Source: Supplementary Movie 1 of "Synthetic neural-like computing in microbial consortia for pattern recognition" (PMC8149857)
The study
The authors engineer E. coli "sender" and "receiver" strains that communicate by a diffusible quorum-sensing molecule, and test whether mixtures of them can classify patterns of a chemical inducer. Most experiments mix the cultures by hand; as an alternative they built a fluidic device with three wells joined by a channel, designed to hold senders in the two side wells and receivers in the centre well.

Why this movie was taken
It is part of the description of the fluidic device. Cell solution was initially added to well 1 only. The supplement does not say which strain was loaded. The view is a single greyscale panel without fluorescence colours, probably of the channel region, though the text does not say exactly where in the device. The printed clock runs from 5 min after the start of incubation to 305 min, in 31 frames (about 10 min apart if evenly spaced). No scale bar is given.

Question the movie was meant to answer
After cells are loaded into one well, where are bacteria found in the imaged part of the device over the next five hours, and does this change with time?

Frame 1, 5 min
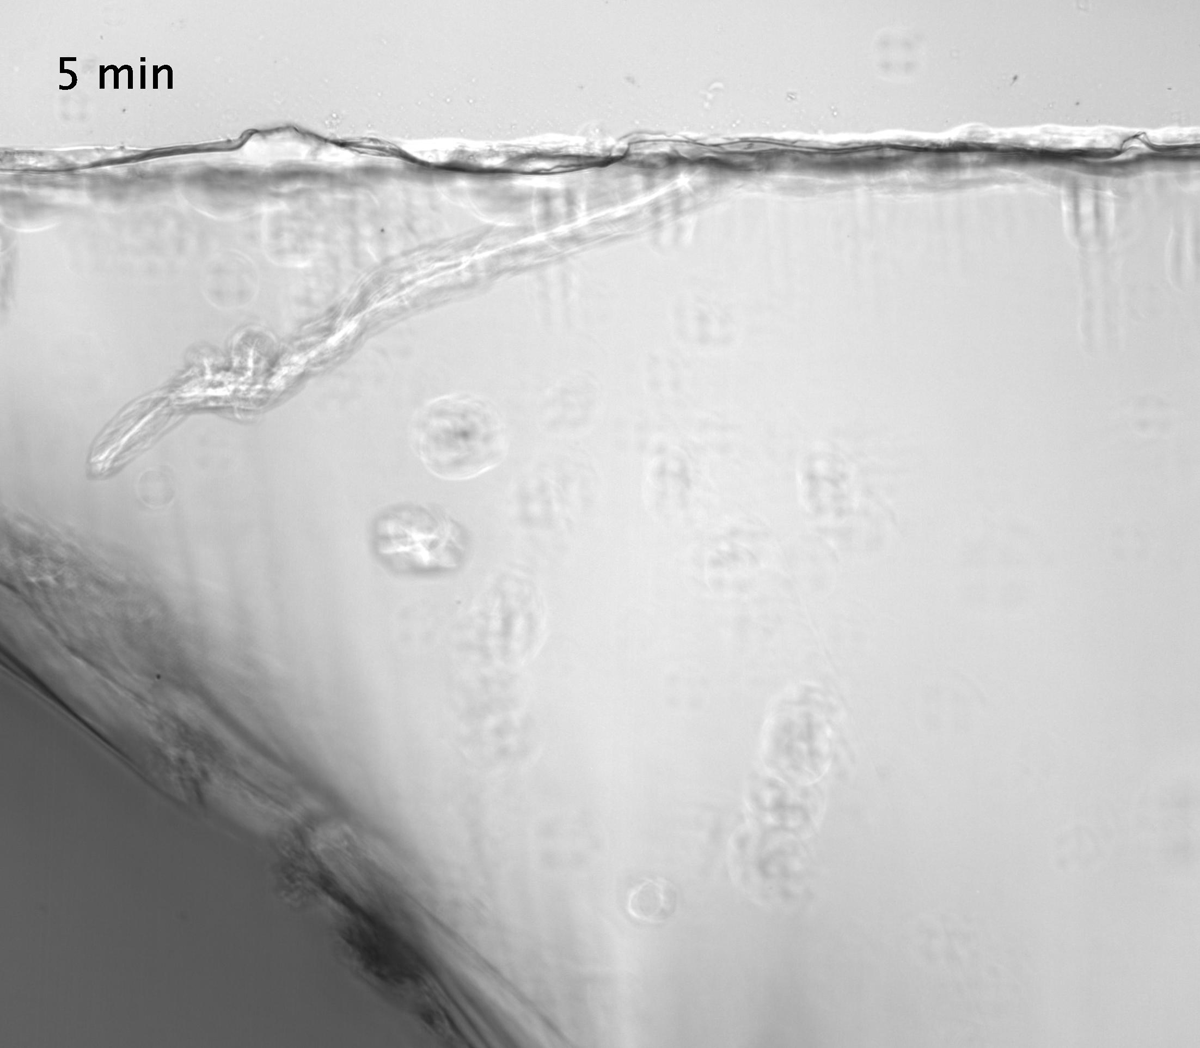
The system is a population of engineered E. coli in a device meant to keep sender and receiver strains in separate wells while their small quorum-sensing molecule diffuses between them through a channel. Senders make the signal and receivers respond by switching on genes, so the design works only if molecules travel and cells largely stay put. That is not guaranteed. In other work, motile E. coli swim at tens of micrometres per second and can spread millimetres within hours, growing cells can double every 20-30 min in rich medium, and even non-swimming cells can be carried by flow. With one well loaded, the movie asks whether bacteria appear in this part of the device over about ten possible generations.

At 5 min, no bacterial population is recognisable in the broad, clear area between the two boundaries: it shows no turbidity or field of rod-sized particles. The fibre and rounded, mostly blurred bodies are far too large and irregular for single E. coli and are probably debris or device surface flaws. A few specks near the edges cannot be identified. The evenly dark area beyond the slanted boundary could be a well or device wall; its darkness alone does not show dense cells. Sparse or out-of-focus bacteria could also escape detection without a label.

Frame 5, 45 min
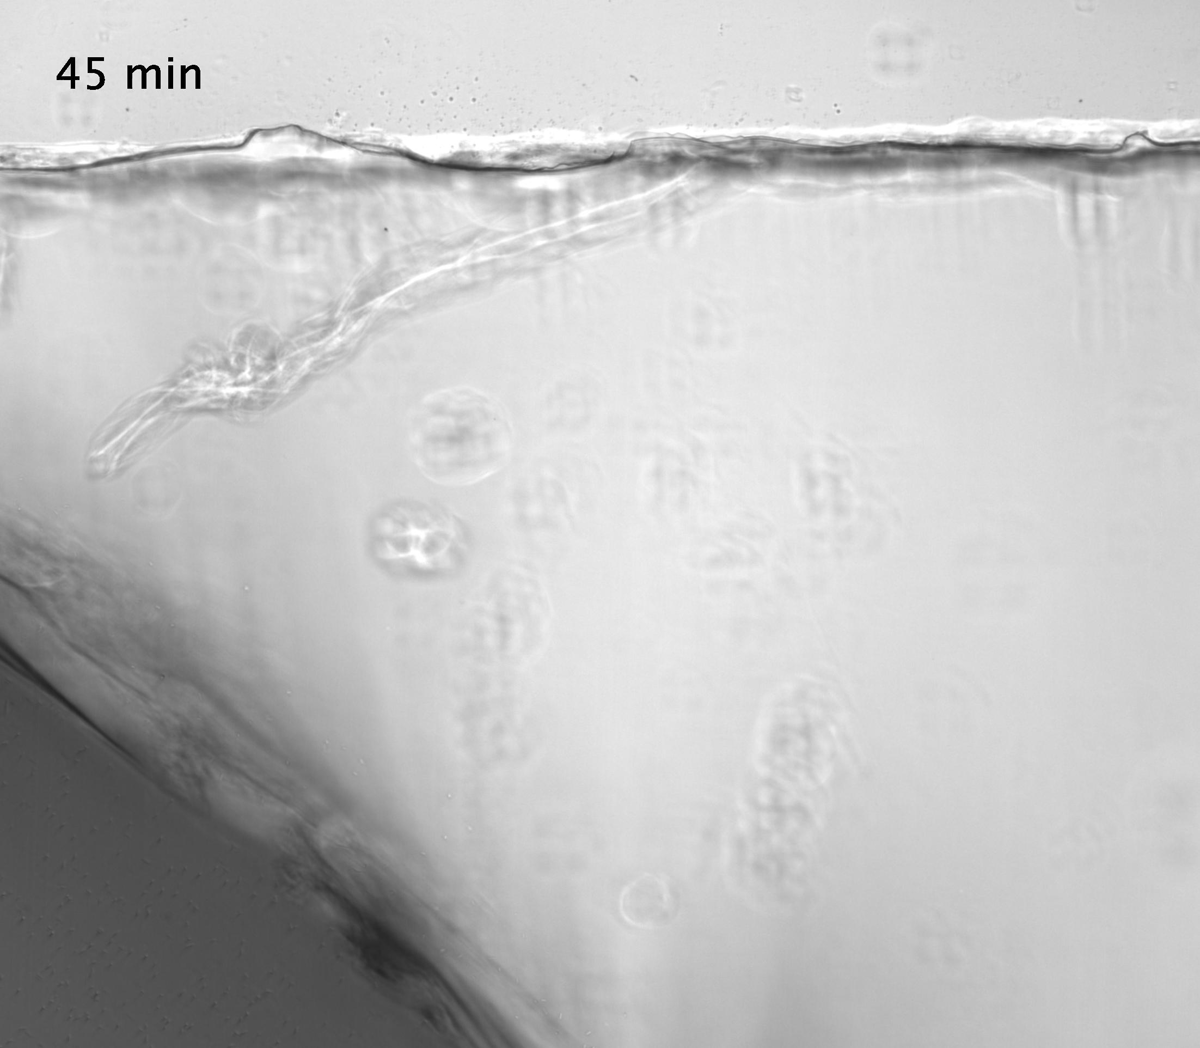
Small particles, plausibly E. coli, now lie scattered through the dark area beyond the slanted boundary, against only a few bright specks in the clear area. In the dark area none can be made out at 5 or 15 min, a handful appear at 25 min, roughly twenty at 35 and roughly a hundred by 45. Division alone would not turn twenty into a hundred in ten minutes, so if these are bacteria, most probably swam, drifted or settled into the focal plane.

The timing needs caution, because the fixed debris also changes sharpness at 45 min: the focus shifted and may have revealed particles already there. The same shift brings out many specks in the strip beyond the opposite boundary, but many of these sit in the same places, with opposite contrast, at 5 min. They are therefore probably fixed surface features, not arriving cells. In the dark area the rise began before the shift, so refocusing is not the whole explanation there. Without a label or resolved rod shapes, cell identity remains likely rather than proven. If they are bacteria, the dark area is probably fluid-filled or bordered by a surface where cells rest, which makes solid wall less likely.

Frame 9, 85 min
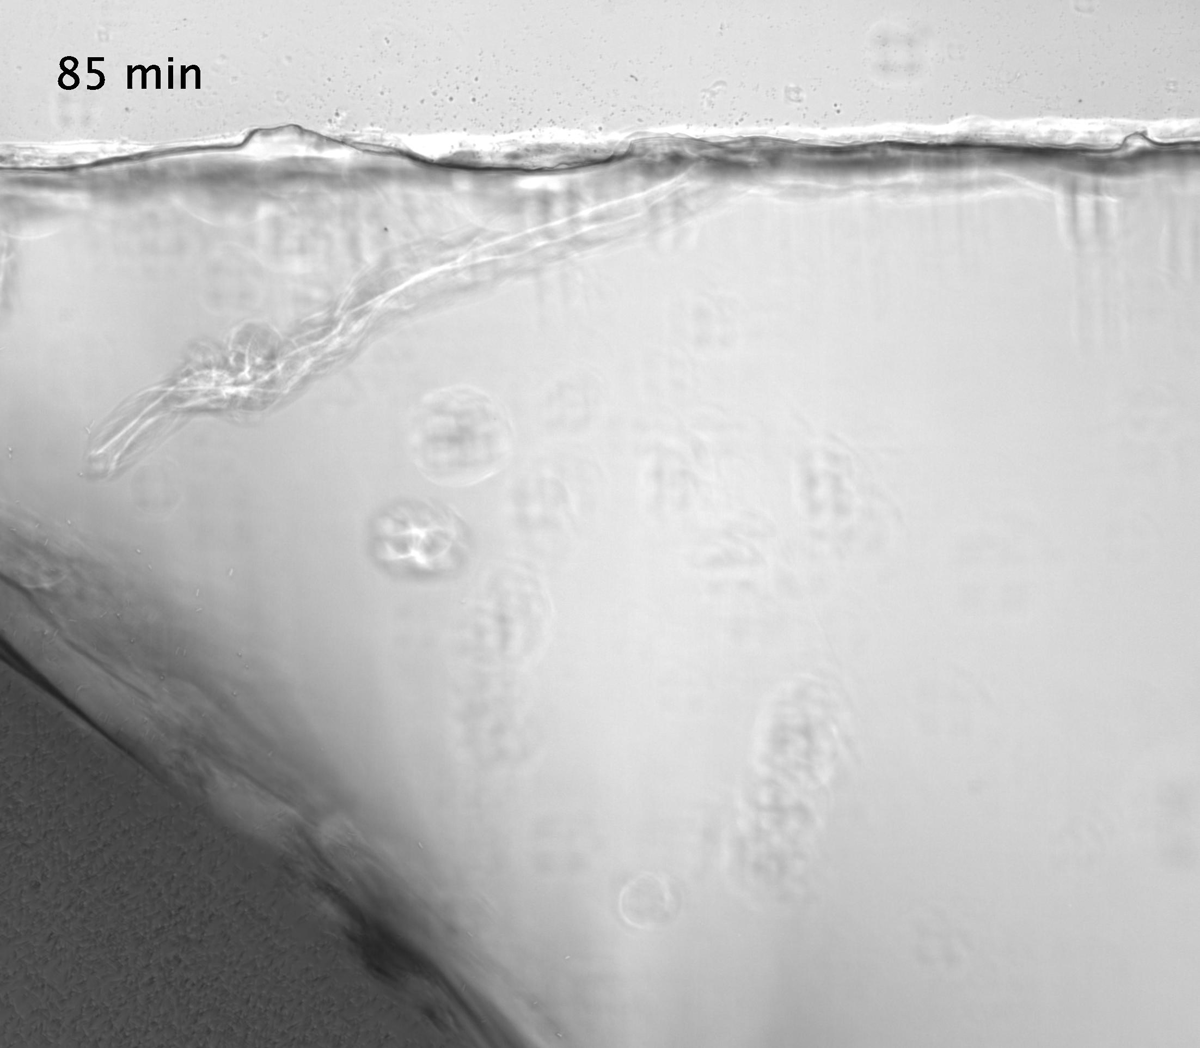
The bacteria are filling the dark compartment beyond the slanted boundary, advancing toward that boundary as they go. The compartment passes from about a hundred scattered particles at 45 min to a nearly continuous carpet by 85 min. At 65 and 75 min the cells are crowded deep in the compartment and thin out to an almost bare margin next to the boundary, and by 85 min that margin has filled. The debris keeps its sharpness throughout, so refocusing is a poor explanation this time. Many particles are short and elongated, which strengthens the identification as E. coli and makes this a fluid-filled compartment, possibly the loaded well.

The countable particles rise at least sevenfold, more than the roughly fourfold that 20-min doublings would give in 40 min. Cells are therefore probably also arriving from deeper in the compartment, or settling onto the focal surface, while dividing.

The clear area stays almost empty, but a few bright, rod-like specks now lie along its edge nearest the crowded compartment, in different places from frame to frame. They may be cells drifting or swimming, though whether they crossed the boundary cannot be seen. The strip on the opposite side shows no comparable increase, so the accumulation is local.

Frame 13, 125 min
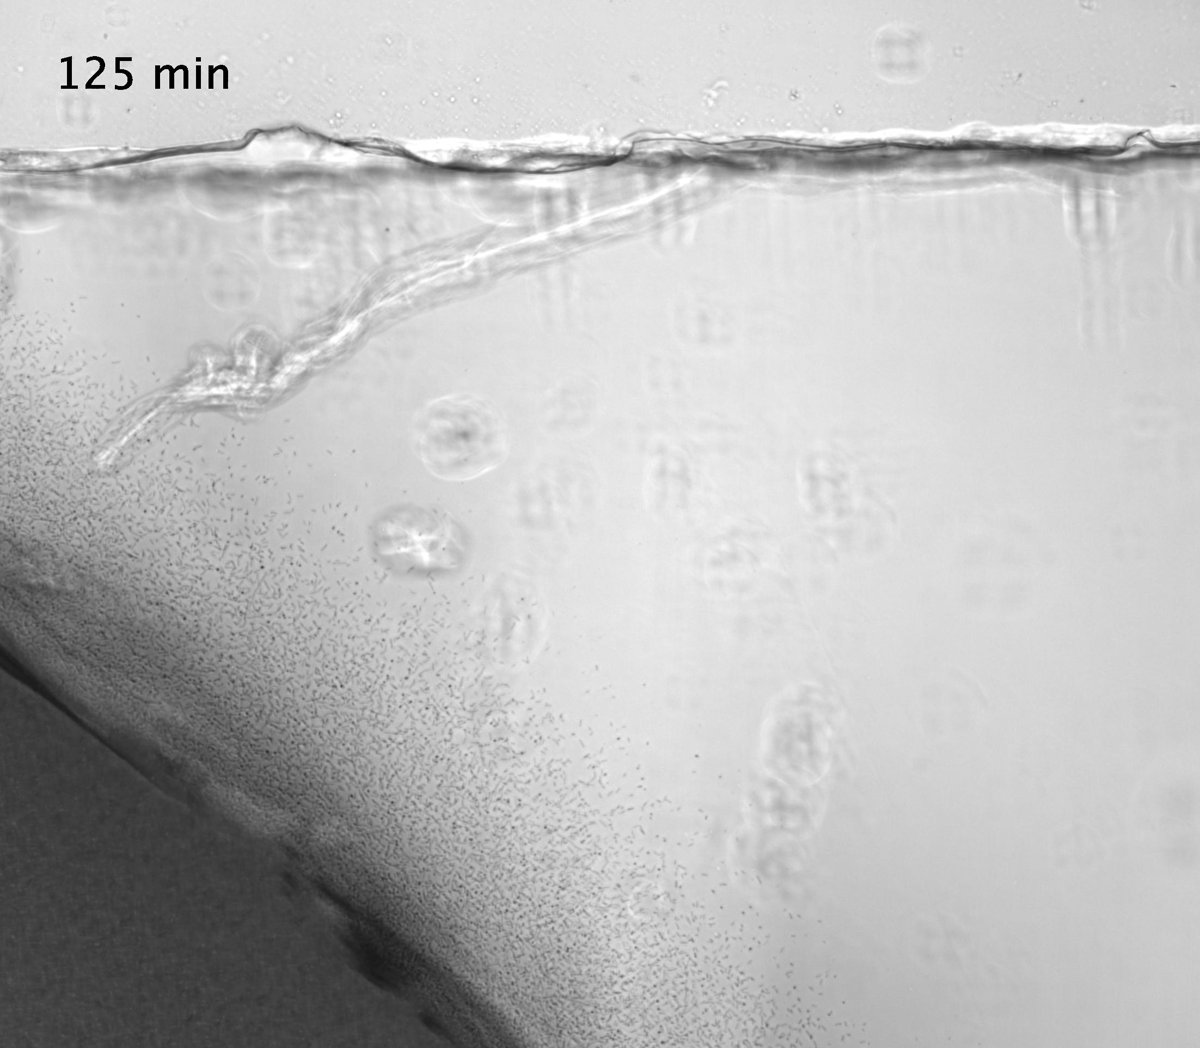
The bacteria are now invading the clear area as an advancing population. Resolved rods, with the shape expected of E. coli, are sparse along the slanted boundary at 95 min, thicken into a band by 105 and form a dense, graded sheet by 125. Density falls away from the boundary, which points to the crowded compartment as the source, so the edge specks at 85 min were probably the first arrivals. A focus shift after 85 min may exaggerate their first appearance, and perhaps the loss of texture in the compartment, but not the steady advance that follows.

The leading cells are scattered at varied angles, so cells are not simply being pushed forward as a packed mass. Judged by cell length, the edge moves only a few micrometres per minute, far slower than free swimming would allow. Jostling, weak motility or slow flow, combined with division, could explain it. Division alone could not give this increase. The far half and the opposite strip show no comparable invasion.

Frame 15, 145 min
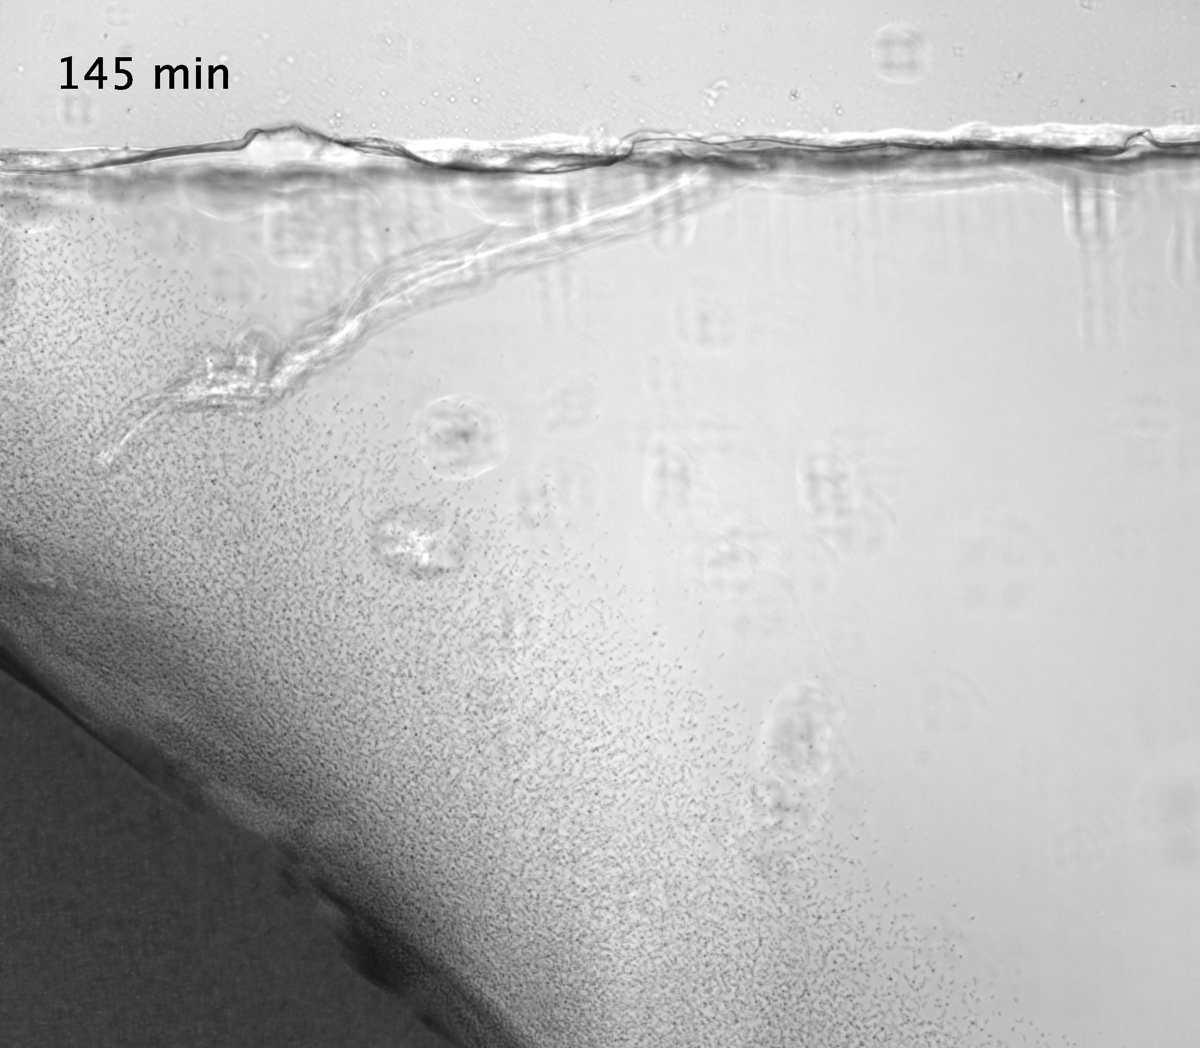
The bacteria are still colonising the clear area, with their front keeping roughly its earlier pace of a few micrometres per minute. By 145 min rods reach the area around the rounded debris and, where the space narrows, come almost to the opposite boundary. The strip beyond shows no matching rise, so that boundary appears to be holding the cells back. The more distant part of the clear area remains nearly empty.

Behind the front, cells have filled in to a broader, more even layer. Fluid gaps remain between many of them, and the edge is still a scatter of separate rods, so this is not a colony expanding only by cells pushing on their neighbours. Continued supply from the boundary, division and random dispersal probably act together. In general, growth plus Brownian jostling can produce a front this slow without vigorous swimming, but gentle flow or spreading of a settling suspension would also fit. Ten-minute sampling cannot follow individual cells or count divisions to separate these.

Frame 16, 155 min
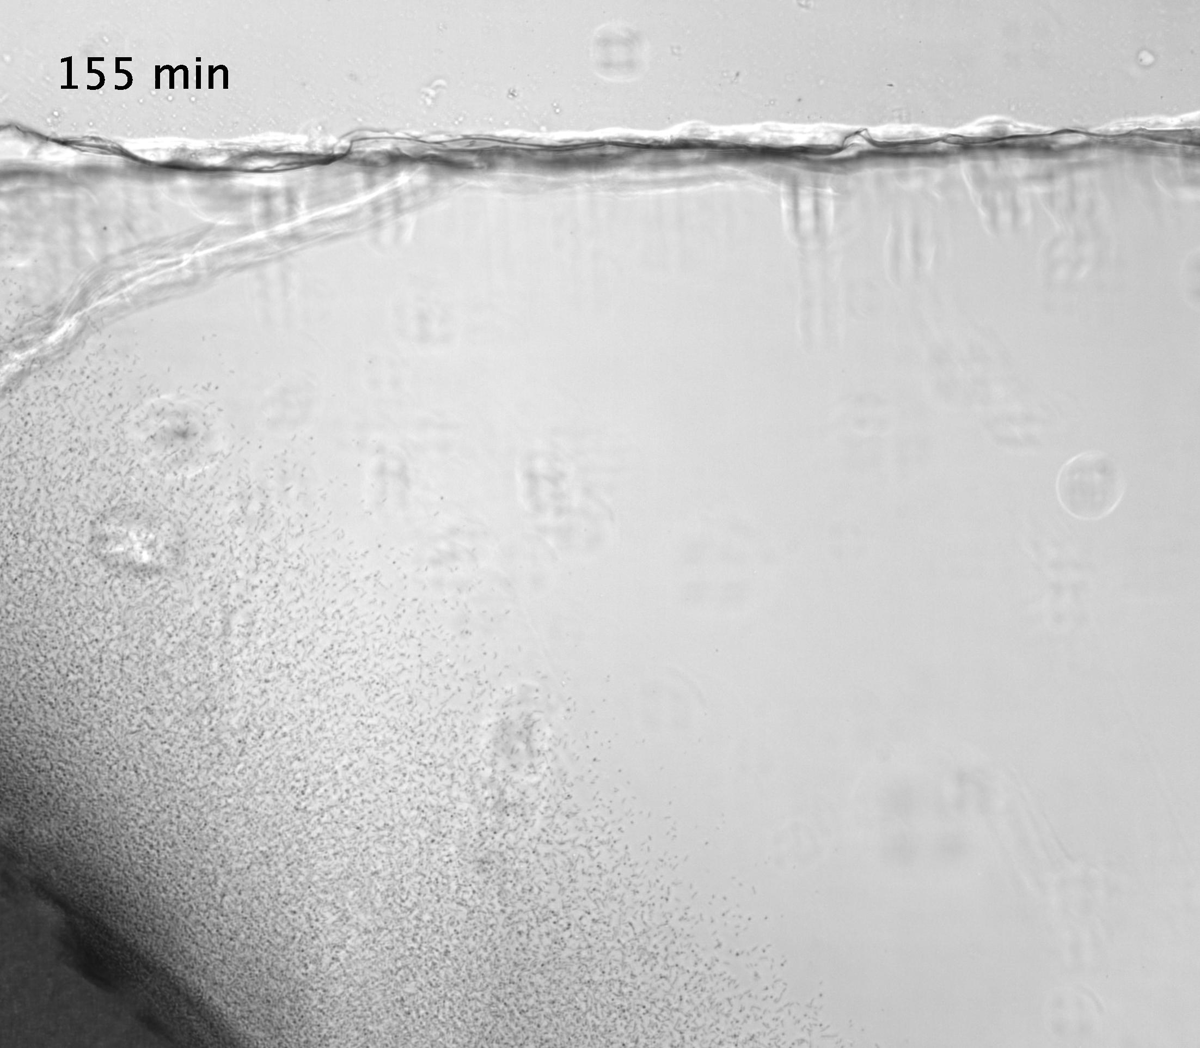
The bacteria are still spreading away from their source compartment, and the front shows no sign of stalling. The field of view was moved between these frames, so the fixed debris is the reference: rods that were thinning out along the near side of the most distant rounded body at 145 min now surround it and lie beyond it. Judged by cell length, that is roughly 15-30 µm in ten minutes, similar to the earlier pace. Behind the edge, gaps between rods have partly filled, probably through division together with continued supply from the compartment.

The move also exposes more of the clear area ahead, which is nearly empty apart from a few isolated specks. No second population is arriving from that side, and fast swimmers, if common, should already have scattered there. This weakens vigorous swimming as the driver, leaving growth with random dispersal, or gentle flow. The strip beyond the opposite boundary still shows no comparable rise.

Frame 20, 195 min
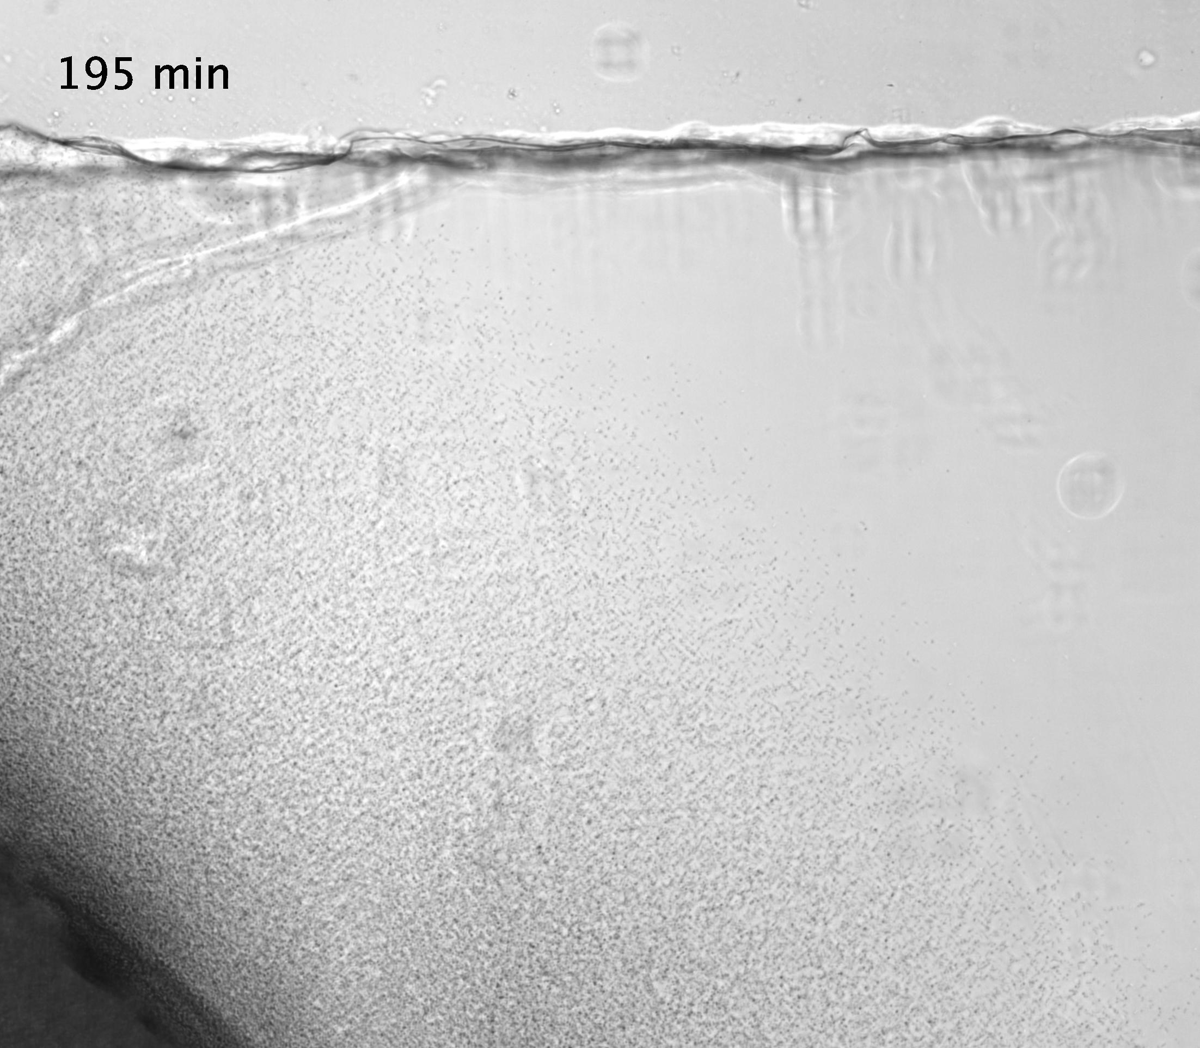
The bacteria keep colonising the clear area at a nearly steady pace. Each ten-minute step carries the scattered edge farther from the slanted boundary, and by 195 min rods are thinning out near the far side of the view. Judged by cell length, the front still covers roughly 2 µm per minute. Passive diffusion from a fixed source should slow with distance, whereas dividing cells that also disperse at random can sustain a constant front. In microchannels, poorly motile E. coli made constant-speed fronts of about 5 µm per minute without flow, although simple growth-plus-Brownian theory predicted only about 1.2; the authors attribute the excess to the space that dividing cells take up (PMC5338255). The pace here falls within that range, so growth plus jostling could be enough, though gentle flow is not excluded.

Behind the front, rods have filled most gaps and obscure the debris, probably by overlapping in depth. Cells also now fill the wedge between the bright curved fibre and the main boundary. Rods already flanked the free end of the fibre by 125-145 min, so the population spread around its tip and need not have crossed it. The strip past the main boundary shows no comparable rise, so that boundary still appears to confine them.

